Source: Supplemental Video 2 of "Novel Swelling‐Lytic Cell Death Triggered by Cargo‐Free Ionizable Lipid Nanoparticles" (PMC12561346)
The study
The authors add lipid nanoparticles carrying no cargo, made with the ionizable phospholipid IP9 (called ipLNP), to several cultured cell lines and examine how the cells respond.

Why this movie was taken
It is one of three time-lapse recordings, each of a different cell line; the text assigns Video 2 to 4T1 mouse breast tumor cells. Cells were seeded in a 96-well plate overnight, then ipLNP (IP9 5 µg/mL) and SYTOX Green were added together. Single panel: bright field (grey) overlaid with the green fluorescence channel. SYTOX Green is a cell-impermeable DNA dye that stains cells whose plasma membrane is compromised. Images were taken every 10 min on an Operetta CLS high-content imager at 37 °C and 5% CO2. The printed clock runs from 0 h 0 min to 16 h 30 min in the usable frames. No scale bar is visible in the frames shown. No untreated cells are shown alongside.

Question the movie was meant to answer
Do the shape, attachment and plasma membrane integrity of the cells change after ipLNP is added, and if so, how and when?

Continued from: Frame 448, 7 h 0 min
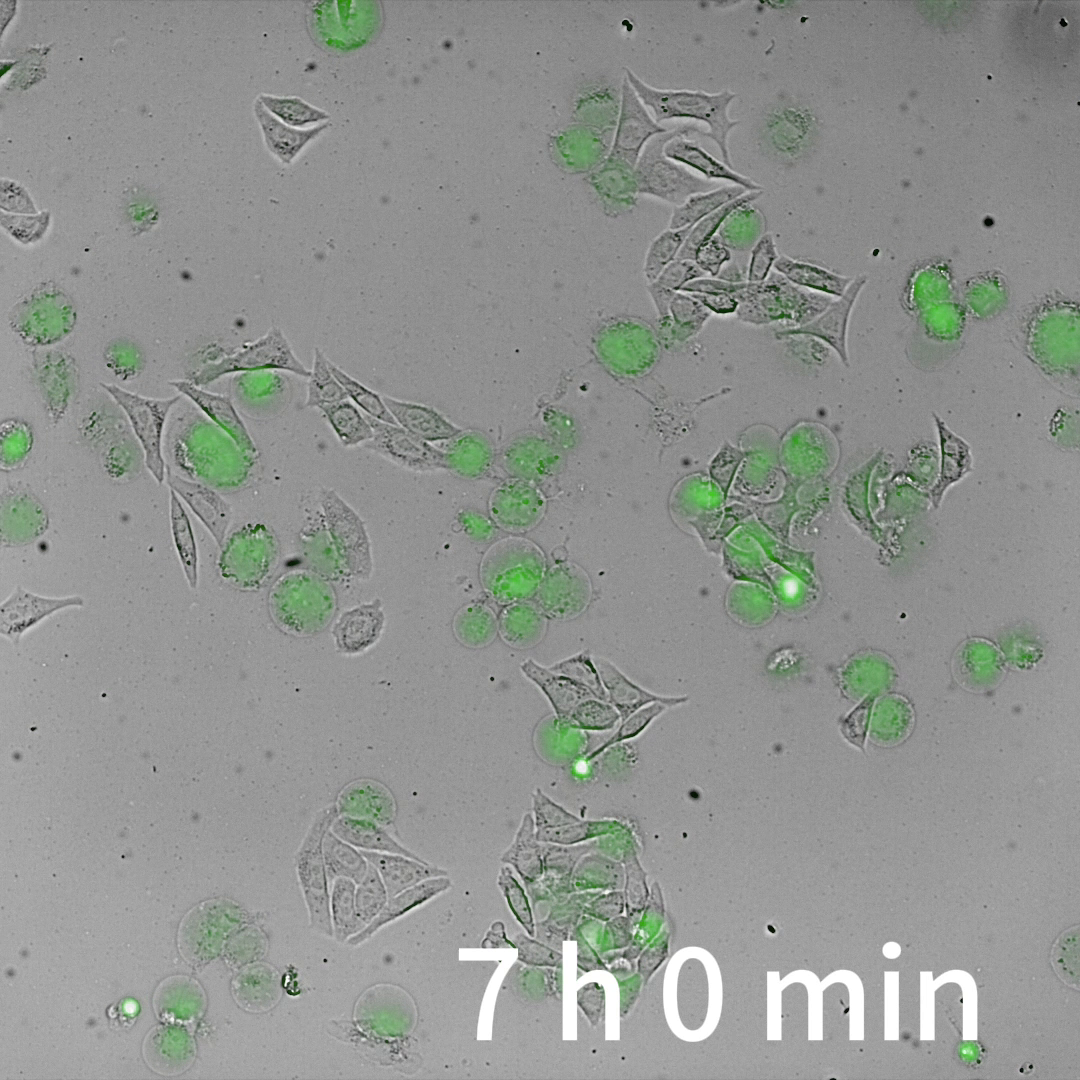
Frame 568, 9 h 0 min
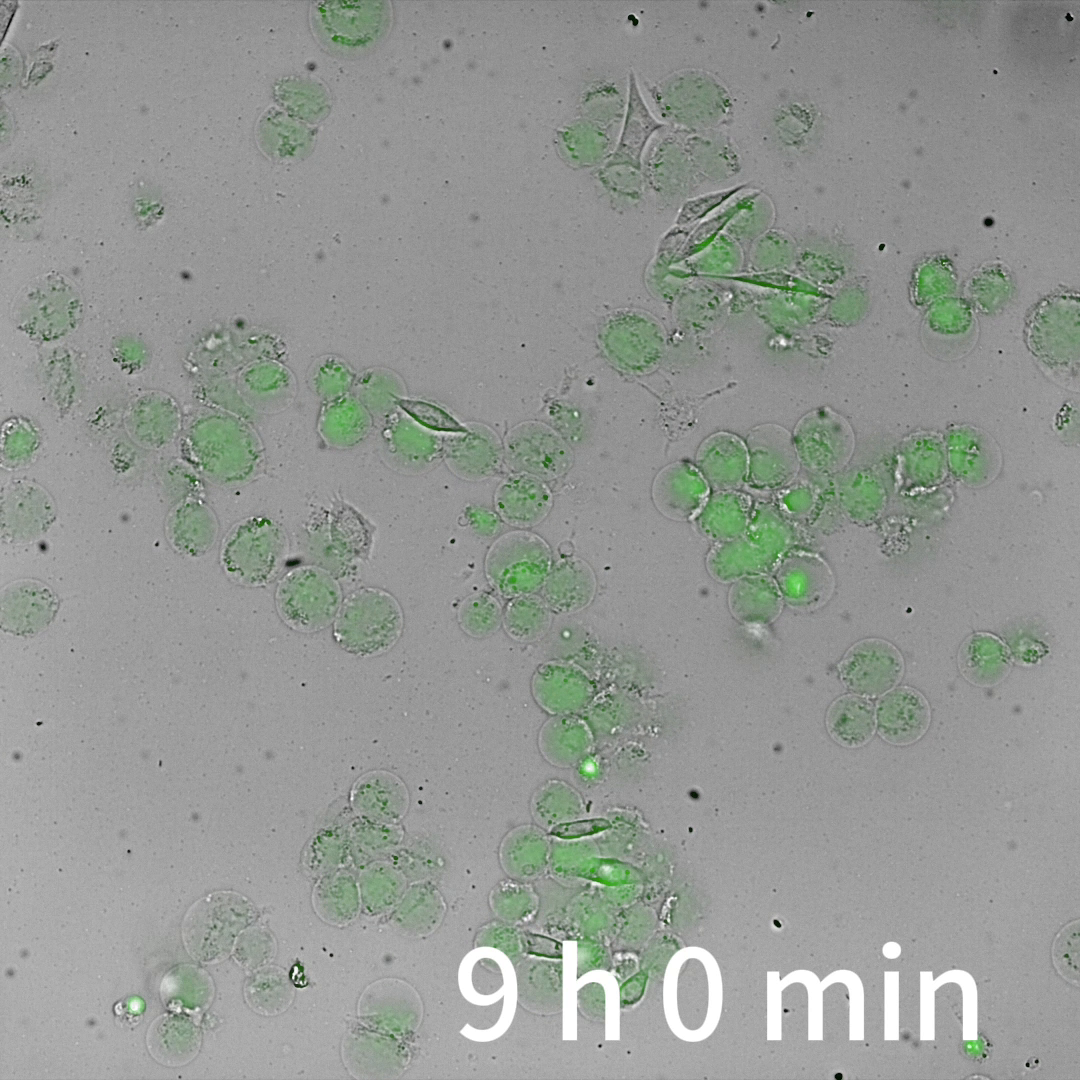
Lytic death has now taken nearly the whole 4T1 culture, leaving about a dozen cells without obvious swelling. The six-cell sheet at the lower left fails cell by cell and is entirely ballooned by 9 h. The remaining cells of the small central island become swollen or granular between 8 h 10 and 8 h 20 min, and two in the upper island go from flat to ballooned between 8 h 50 and 9 h. Long contraction is therefore not a required first step: many cells lose osmotic control while still spread, and swelling itself probably tears their adhesions.

The remaining slender cells, mostly wedged among dead neighbours, still resist swelling, perhaps through lower particle uptake or better membrane repair.

Most ballooned cells stay as intact-looking spheres, so dye-permeable membranes need not disintegrate; this resembles pyroptosis, ferroptosis or another regulated necrosis more than apoptosis. SYTOX Green-positive area levels off after about 8 h 20 min, when few unstained cells are left, and the dye fades in many older corpses, possibly from DNA loss or degradation, or bleaching. A dimmer signal here does not mean recovery.

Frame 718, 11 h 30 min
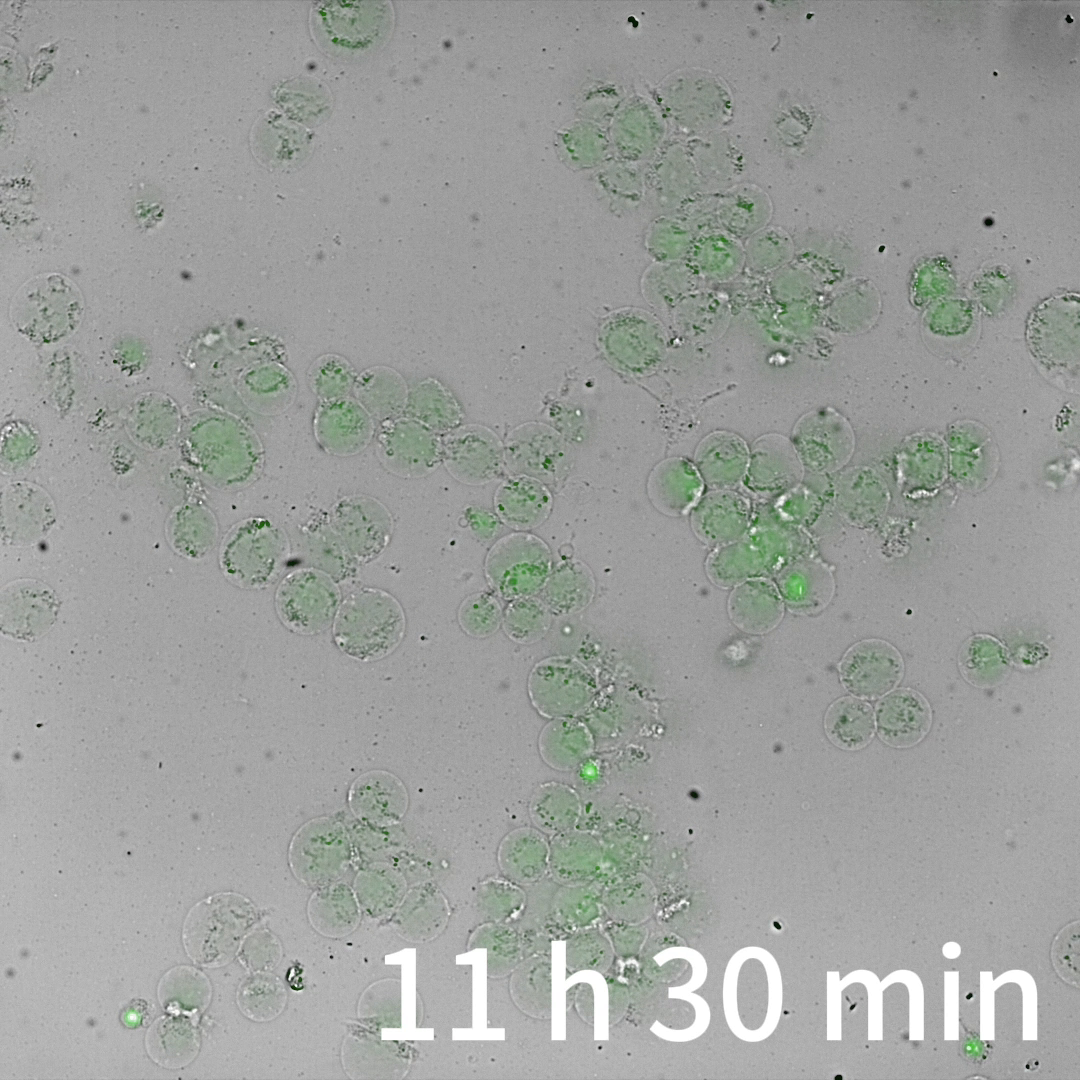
The last 4T1 cells that still held their shape have now lost osmotic control, so no clearly spread or slender cell remains inside the field. By 10 h 30 min the spiky cell of the upper island, the spindle cell in the central chain and the ragged cell left of centre have become rounded, granular balloons. The slender cells of the large lower island have also gone. Their apparent resistance was therefore only a delay, probably reflecting differences in particle uptake, membrane repair or the death machinery.

From 10 h 30 min the culture changes little. Most corpses stay in place as thin-walled spheres, suggesting that ion and water movement through the leaky membranes has largely equilibrated without general disintegration. SYTOX Green weakens further and looks diffuse in many, while a compact nucleus in the large central cluster stays bright. That contrast suggests uneven DNA retention or condensation, although bleaching may contribute. Without untreated cells, ipLNP remains the likely rather than proven cause.

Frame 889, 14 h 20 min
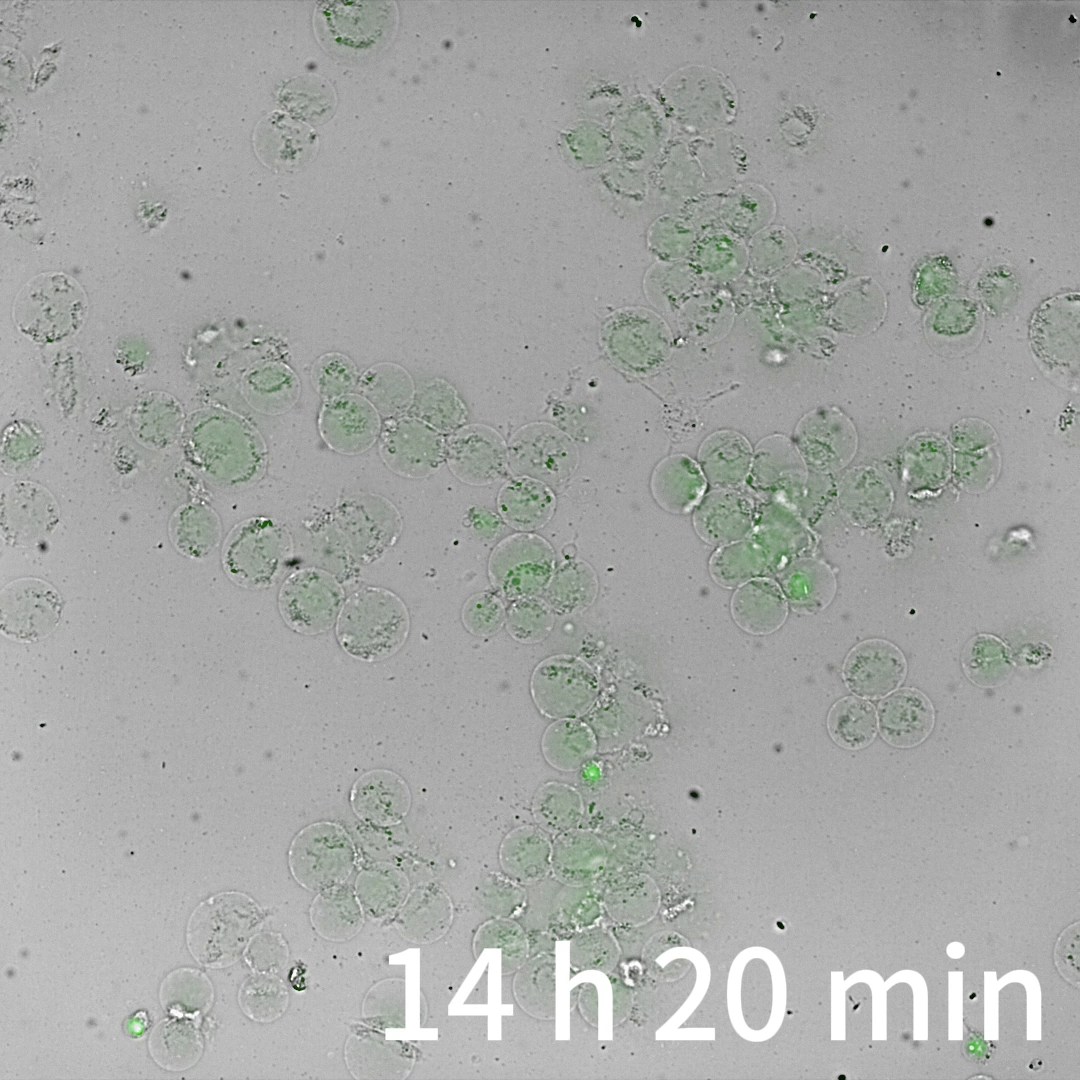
The 4T1 culture has stayed at its endpoint for almost three hours: no cell respreads, divides or rebuilds an adhesion, so neither recovery nor regrowth from a hidden survivor is visible. The ballooned corpses keep nearly the same size and outline, which fits osmotic equilibration through leaky membranes. They also stay attached to the well and to each other while loose debris drifts between the clusters, so residual adhesions or sticky remnants probably still anchor them.

Granules inside many corpses hold their places, as in the cell at the top of the small group above the central column. Collapsed organelles are probably trapped in a remnant cytoskeletal or coagulated protein scaffold rather than floating freely.

SYTOX Green dims by about a quarter in the ballooned corpses, while several compact bodies lose little or nothing, probably because their DNA remains condensed. Bleaching alone would dim both, so slow loss or breakdown of DNA in the balloons is more likely, unless the display clips the brightest bodies.

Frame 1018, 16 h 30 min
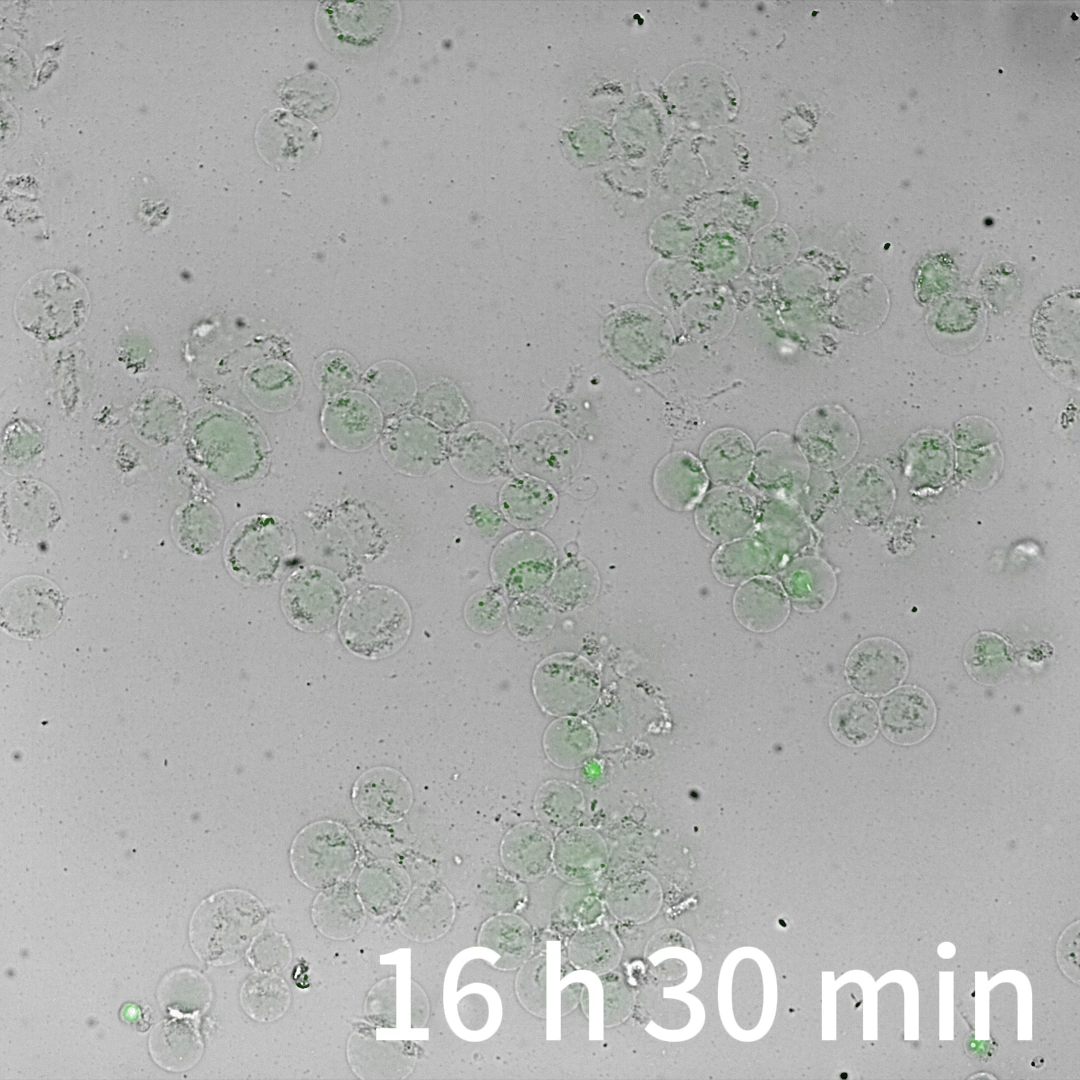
The 4T1 culture stays dead for these last two hours: no cell respreads, divides or regains a sealed, shape-holding state. Almost every balloon keeps its size, neighbours and granule pattern, so the leaky membranes still hold together as shells long after they stop controlling ions and water. Slow breakdown may continue locally: one corpse in the group left of centre loses its thin outline by about 15 h 30 min and keeps mostly granules, probably by rupture, although a small focus change could hide the edge. The compact SYTOX Green-positive remnant at the lower left shifts slightly while the balloons beside it stay put, so it is probably only loosely attached.

Over the whole movie, cells divided and respread early. One round cell lysed at 2 h and a few more by 4 h; membrane failure then spread from about 4 h 10 min and most cells had ballooned by 9 h, some after contracting and others while still spread. This fits ipLNP-induced lytic death, but without untreated cells or pathway markers neither the cause nor the mechanism is settled.

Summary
4T1 cells keep their shape through adhesion, actomyosin tension and cell contacts, and keep their volume through a sealed plasma membrane that also excludes SYTOX Green. For the first hours after ipLNP addition these systems mostly worked. Some cells retracted, several divided within the first two hours, at times with violent blebbing, and most daughters had respread by 4 h; one pair apparently merged again.

The first failure was a round, undivided cell that lysed at 2 h, followed by isolated losses from about 3 h 30 min to 4 h. From about 4 h 10 min dye entry spread through the culture: SYTOX Green-positive area reached half its maximum near 6 h 30 min and levelled off after 8 h 20 min. Cells swelled into spheres, often one frame before the dye became visible, probably as ions and water entered first. In the kymograph, dye enters one part of the right-hand central cluster abruptly near 6 h but another only near 8 h, so the culture's gradual loss is built from fast, staggered failures of individual cells.

Most cells had ballooned by 9 h and the last shape-holding ones by 10 h 20 min. To 16 h 30 min the corpses stayed largely intact as shells, with fading SYTOX Green and no recovery.

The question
Yes: shape, attachment and membrane integrity all change. The 0 h 50 min frame shows retraction and rounding without clear dye entry in cells, alongside division. The 4 h frame shows mostly spread cells with a few stained. The frames from 4 h 10 min to 9 h show leakage and ballooning spreading to nearly every cell, and 11 h 30 min shows no spread cells. Some cells contracted before leaking; others swelled while still spread. Corpses lost spread adhesion but largely stayed in place, so full detachment was uncommon.

The movie answers what happens and when clearly, but whether ipLNP causes it only partly, because no untreated cells are shown; the paper's other two movies follow other cell lines and also end in swelling and staining. It does not identify the death pathway.

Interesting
1. Faint speckled SYTOX Green rises over spread cells in the right-hand central cluster from about 3 h, well before abrupt staining near 6 h, while flat cells of the lower-left sheet stay dark. It could be dye in endosomes, slight repairable leakage, or out-of-focus signal. The rise is clear; its source is not. Confocal imaging with endosome and galectin reporters, plus a membrane-repair reporter, would separate these.

2. Several cells became swollen or granular one frame (10 min) before visible dye, including a lower-left daughter at 4 h 50 min and the last spindle cell at 10 h 10 min. Small ion-conducting lesions may come before dye-passing ones, as in gasdermin or ferroptotic death elsewhere, though slow dye binding could also delay the signal. Faster imaging, ion or calcium reporters, osmoprotectants, ferroptosis inhibitors and gasdermin, MLKL or NINJ1 knockouts would test it.

3. Dying cells take different forms: most balloon with diffuse, fading SYTOX Green, but a few stay compact and bright. From 9 h to the end the balloons lose more than half their signal while the compact bodies lose much less, which argues against bleaching alone, unless the display clips the brightest ones. The upper-left cell collapsed into a blebbed body by 3 h 40 min and stained at 4 h 10 min, so some may die by apoptosis with secondary leakage. The difference is clear; the mechanism is uncertain. Caspase reporters and inhibitors, labelled histones and nuclear envelope, and reduced light exposure would test it.

